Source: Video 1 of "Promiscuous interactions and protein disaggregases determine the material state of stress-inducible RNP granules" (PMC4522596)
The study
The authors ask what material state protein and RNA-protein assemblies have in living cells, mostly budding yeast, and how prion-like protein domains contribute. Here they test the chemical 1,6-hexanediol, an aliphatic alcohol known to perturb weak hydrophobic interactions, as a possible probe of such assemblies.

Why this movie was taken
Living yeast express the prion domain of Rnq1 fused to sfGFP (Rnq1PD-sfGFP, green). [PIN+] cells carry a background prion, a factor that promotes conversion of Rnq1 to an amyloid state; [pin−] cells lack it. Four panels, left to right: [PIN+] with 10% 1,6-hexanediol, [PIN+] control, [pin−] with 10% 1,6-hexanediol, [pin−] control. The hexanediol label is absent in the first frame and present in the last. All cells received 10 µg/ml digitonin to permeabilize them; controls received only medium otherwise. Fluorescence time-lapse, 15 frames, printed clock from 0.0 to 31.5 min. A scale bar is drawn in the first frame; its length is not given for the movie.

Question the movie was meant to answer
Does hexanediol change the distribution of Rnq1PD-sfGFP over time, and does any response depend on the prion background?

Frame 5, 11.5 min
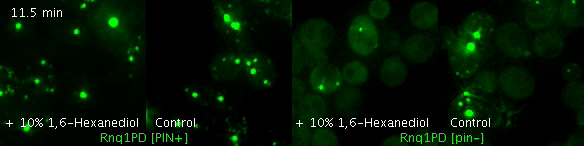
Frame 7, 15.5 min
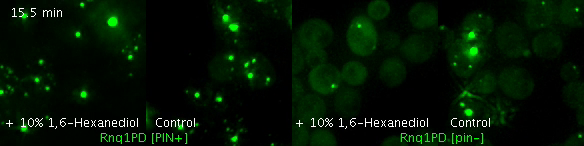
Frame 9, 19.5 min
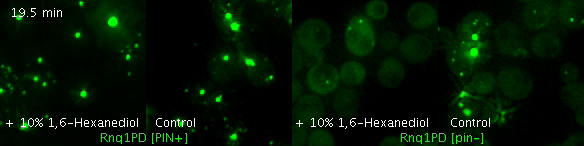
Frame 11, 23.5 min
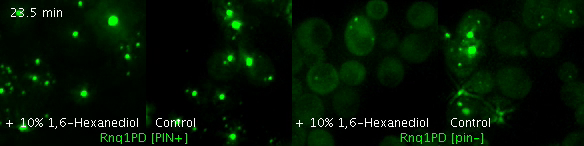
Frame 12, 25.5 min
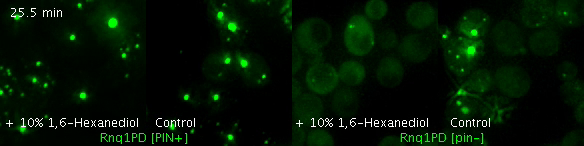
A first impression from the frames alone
Small puncta appear in previously diffuse [pin−] control cells, while hazy hexanediol-treated cells stay smooth. Seen: the round middle cell is nearly even at the start. It shows a faint speck or two from about 9.5 min and several clearer ones from 23.5 to 31.5 min. Its larger neighbour gains specks only at about 29.5 to 31.5 min, and a far upper cell looks speckled from about 25.5 min. The large-focus cell also holds more small roaming puncta later than at 0 min. The hazy treated [pin−] cells without foci show no comparable gain. The notes mention roaming puncta but not this trend. Inference: Rnq1PD-sfGFP may be nucleating new assemblies without a [PIN+] template, perhaps through digitonin, loss of ATP or pH control, or stress on the slide. Hexanediol would then block assembly as well as dissolve existing foci. A focal plane drifting toward the cortex, or autofluorescent granules, could look similar.

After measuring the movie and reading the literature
Late specks in two untreated prion-free cells
Two of five hazy untreated prion-free yeast cells show clear bright specks in the last ten minutes, but this is not a trend of the whole panel, and part of the smooth look of the first frames comes from image processing.

Tests that count against the finding come first. Taken cell by cell, the late gain in speck contrast does not differ between hazy control cells (n=5) and hazy hexanediol-treated cells (n=6; p 0.66). Sustained bright late specks occur in 2 of 5 control and 0 of 6 treated cells (p 0.18). The tests that would settle the cause, namely full z-stacks, digitonin-free cells and cells without the reporter, cannot be run on this material.

What is seen is narrower than the first reader's trend. Yeast without the [PIN+] prion keep part of their Rnq1PD-sfGFP as haze. In the round middle cell, specks average two per frame from 23.5 min, against none in the first three frames. Its larger neighbour shows a bright speck at 29.5 min and weaker ones at 31.5 min. No hazy treated cell reaches the same brightness. The detector works in treated cells: it finds one cell's focus before it dissolves (2.60, falling to about 0.2).

The early part is unsafe. The opening frames are smoothed, and grain nearly doubles by frame 5. Smoothing later frames to match erases the middle cell's specks of 9.5 to 15.5 min and of 23.5 min, but keeps those from 25.5 min and the neighbour's at 29.5 min. The far upper cell was not free of foci at the start. Among the other hazy control cells one hardly changes, one loses specks and one gains faint ones only. One treated cell rises faintly. The large-focus cell's small specks level off early.

For the two positive cells I favour slow, prion-independent assembly of a strongly expressed sticky domain (GPD promoter). The paper shows such assemblies without amyloid, and in Video 2 specks emerge from haze after hexanediol is removed, from 8 to about 20 per field. The close rival is movement of existing specks or cells in depth. The middle cell's speck contrast goes with its own edge sharpness (rho 0.55, p 0.06), though not with the brightness of the nearby strands, and the images are projections. Haze does not fall as specks appear.

Cause is untested: every cell had digitonin. Hexanediol blocking assembly is untested too. The paper reports the foci and their return after wash-out, and I found no mention of this change in mock cells. Stress-driven, hexanediol-soluble condensates of another prion domain in [pin-] yeast are published. What remains is a weak hint in two cells.

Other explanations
1) Existing roaming specks entering the imaged depth, or axial movement of individual cells (about 0.35). For: edge sharpness of the middle cell rises (0.07 to 0.20) and its speck contrast follows it (rho 0.55, p 0.06); strands in the panel brighten and fade, label pixels removed: 49, 28 ... 93 at frame 11 ... 56; z spacing not given. Against: speck contrast does not follow strand brightness (rho -0.17 and 0.02); images project 8-14 sections; other cells do not gain together.
2) Compression or noise only (about 0.1 for the late specks, about 0.7 for the 9.5 min onset). For: grain change and smoothing test. Against: late specks survive.
3) Assembly provoked by digitonin, acidification, ATP loss or slide stress (about 0.1). Deciding tests (digitonin-free cells, pH or ATP reading) cannot be run: every cell had digitonin. Such stresses assemble other proteins.
4) Autofluorescent granules: unlikely, but no reporter-free cells are available.
Hexanediol blocking new assembly: untested; 2 of 5 against 0 of 6 cells (p 0.18) from one field each cannot show it.

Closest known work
Nearest: the source, PMC4522596 (opened): same protein, prion-free non-amyloid foci, and foci re-forming from haze after hexanediol removal. What is left as new is only that specks may also appear in mock-treated cells with digitonin, seen in 2 of 5. PMC11736011 (passages read): Sup35N-YFP makes globular hexanediol-soluble condensates in [psi- pin-] cells, increased within 2-15 min of osmotic stress; other protein and trigger. PMC4850707 (passages read): cytosolic acidification drives widespread protein assembly; supports the stress rival only. PMC5014549 (passages read): hexanediol disrupts structures beyond liquid compartments and triggers stress granules. PMC10526957 and PMC4287349: search openings only.

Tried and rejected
Panel-wide trend: rejected (cell-level p 0.66). Absolute DoG >10 counts were biased by mask edges and cell brightness; replaced by haze-normalised contrast. JPEG model of the early frames failed; DCT smoothing used. The first strand measurement included label pixels; repeated without them. Soluble-pool loss: looked for, not found. First script failed on an import. Searches in checks gave no report of this trend.

